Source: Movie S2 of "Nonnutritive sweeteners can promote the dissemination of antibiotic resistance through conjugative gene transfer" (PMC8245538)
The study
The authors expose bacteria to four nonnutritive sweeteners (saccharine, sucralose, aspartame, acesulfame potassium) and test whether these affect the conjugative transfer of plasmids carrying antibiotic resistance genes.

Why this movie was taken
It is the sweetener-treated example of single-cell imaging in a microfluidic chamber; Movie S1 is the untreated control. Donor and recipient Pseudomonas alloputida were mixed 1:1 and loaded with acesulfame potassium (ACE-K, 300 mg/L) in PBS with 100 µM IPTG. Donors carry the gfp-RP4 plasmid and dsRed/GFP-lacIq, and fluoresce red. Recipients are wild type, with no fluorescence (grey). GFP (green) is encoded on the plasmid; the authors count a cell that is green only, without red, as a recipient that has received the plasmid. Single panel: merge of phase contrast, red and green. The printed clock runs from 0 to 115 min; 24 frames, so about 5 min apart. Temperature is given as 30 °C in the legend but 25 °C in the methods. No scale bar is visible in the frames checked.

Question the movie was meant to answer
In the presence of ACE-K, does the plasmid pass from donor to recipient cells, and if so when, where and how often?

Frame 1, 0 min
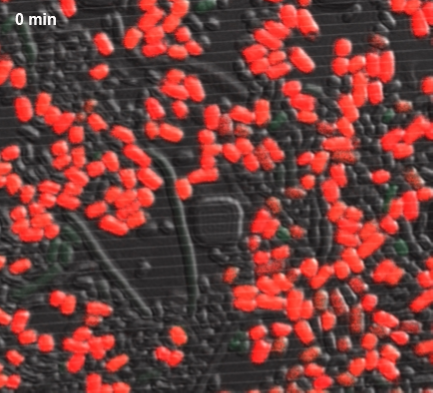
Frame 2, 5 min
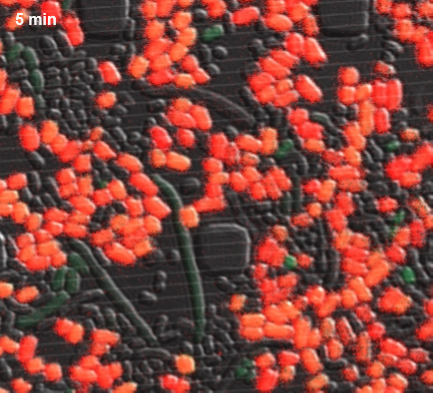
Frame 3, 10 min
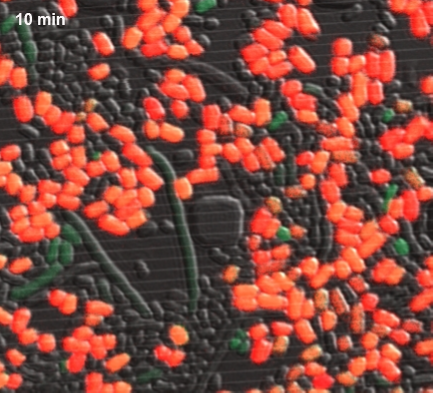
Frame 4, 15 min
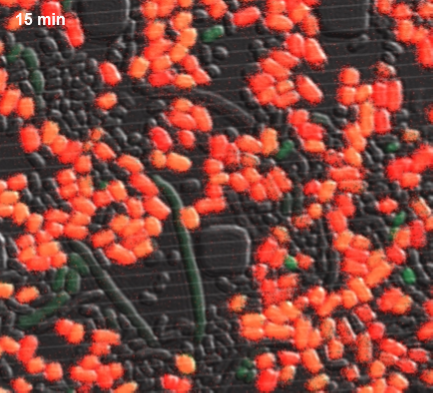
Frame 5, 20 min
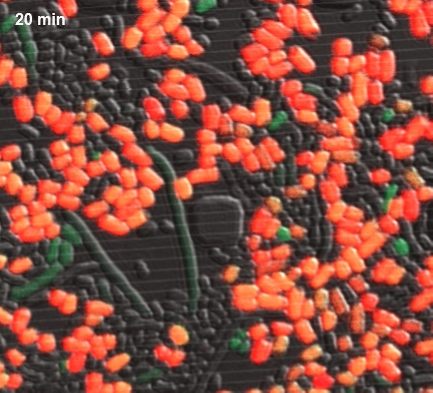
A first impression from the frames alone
The whole GFP-only population exists in the first picture and no dark recipient joins it. The frames show the same GFP-only cells throughout. They brighten only in step with donors, and unlabelled recipients in continuous donor contact stay dark. The background method counts green-only cells as transfers, and the legend reports a succession of about 20 events, yet I see no succession. Inference: most of these cells were transconjugants (or something else) before imaging and were revealed by rising GFP display. Alternatively, starved or oxygen-poor recipients carry the plasmid silently. If so, counting cells as they cross a visibility threshold would turn a fixed population into an apparent transfer rate.

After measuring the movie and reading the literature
Green cells revealed by display gain, not transfer
In the sweetener movie all 13 green-only cell regions measured are already there in the first picture and no clearly visible new one appears; at least part of their early lighting-up comes from one camera exposure being shown again, with the green turned up, under a later clock label.

The question is whether recipients acquire the plasmid while being watched. Several needed tests are unavailable: raw green at fixed exposure, a real time-zero picture and a recipients-only control. Where the green-only cells came from is therefore untested.

What is seen in Movie S2: 13 of 13 green, non-red regions are detectable in 24 of 24 frames. In raw colour they brighten several fold, as donors do. Relative to donors, 12 of 13 stay within 20%, all falling slightly, and one filament, green from the start, gains 41%. No new green-only cell appears, including in the zone touching donors. There the search recovered 92-96% of synthetic cells at about 30% of donor green, but only 53-61% at about 20%, so faint newcomers could be missed. In the control movie, two cells do rise about threefold relative to donors. Cell-specific onset is thus detectable, and the fixed set is a property of S2, not of both movies.

At least part of the brightening is display. The 10 and 20 min frames are one exposure: background sensor noise matches at r=0.98, red noise in donors at 0.99, and green is multiplied by 1.19. The 0 and 25 min frames share their phase exposure (r=0.98), though their green fit is looser. These are 2 of 276 pairs; the next value is 0.58, the median 0.06. The control movie has four such sets. The 5 and 15 min frames may be late exposures, by stage position and green ratios, but phase similarity does not settle this. That the whole ramp is display is inference; a real GFP rise may contribute.

The observation is confirmed, with a slight lag behind donors. Of the interpretation, 'revealed by rising GFP display' is supported; 'transconjugants before imaging' and 'silent plasmid' are not tested. A fixed threshold on the unchanged set gives 3, 7, 9, 10, 10, 10, 12 regions over 0 to 30 min. Fig. 2g has a similar shape, but whether its counts used such images is unknown, and Fig. 2a and one dim ACE-K cell in Fig. 2b show apparent onsets.

The paper reports transfer within 5 min and 20 events; I found no mention of repeats or rescaling. The nearest study opened, PMC9849209, times onset per cell with an independent marker. What is new here concerns the movie files, not biology. Original files with acquisition times would settle it. I make no claim about why the movies were assembled this way.

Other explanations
(a) Real GFP rise in all cells (IPTG induction, maturation, oxygen). Against: in pair 3/5 red and phase are one exposure while green is scaled. For: the step from frame 6 to 7 and the loose 1/6 green fit leave room. About 0.25 as a main contributor.
(b) Real succession of about 20 transfers as in the legend. Against: 13 of 13 regions in frame 1, 0 newcomers, good recall near donors. For: a transfer below the detection limit, or before the first genuine exposure. About 0.05 within the displayed sequence.
(c) Codec copied frames. Against: repeats are separated by a frame displaced 28 px and have another green gain, in both movies. About 0.02.
(d) Green-only cells are not new transconjugants (donors without dsRed, contaminants). Filaments and dim groups fit poorly with fresh transfer; no recipient-only control. About 0.3, untested.
(e) Silent plasmid in starved or oxygen-poor recipients: plasmid content is not visible. Untested.
(f) Bleaching or focus: donor red falls about 10% and focus changes reverse; cannot give a 3-5 fold green rise, but could contribute to the 5-19% relative fall.

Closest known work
Nearest opened: PMC9849209, live imaging of F plasmid transfer in E. coli. Same: transfer scored per cell from fluorescence. Differs: another plasmid and host, an independent ParB focus marks entry, and individual cells show timed onsets. Left as new here: only that these two movies re-use exposures and that S2 shows no visible new green-only cell; no new biology.
PMC11358341 (opened): RP4 plate counts inflated by transfer on the plates; cites the source paper. Same lesson of misassigned timing, different assay.
PMC8326584 (opened): low nutrients cut transfer of IncP-1 pKJK5 by logs; makes little transfer in PBS unsurprising.
PMC8245538 (source, opened): does not report either point.
PMC9373378 (opened, no match for microfluidic imaging). PMC8397710 and PMC8776777 seen in search only. One search for a correction or comment on the source found none.

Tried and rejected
Green noise in dark pixels was too weak to separate repeats from normal pairs (0.58 for 3/5 and 0.35 for 1/6, against 0.25-0.47), so the claim rests on phase and red noise. Phase similarity did not place frames 2, 4, 3 or 5 in time. Weak regions at donor edges follow focus and were dropped as bleed-through. The spots near (123,379) and (190,395) are existing cells that moved. My first wording 'flat' was too loose: 12 of 13 regions fall 5-19% and one rises 41%. My first search left out donor-contact recipients; a check adds them.

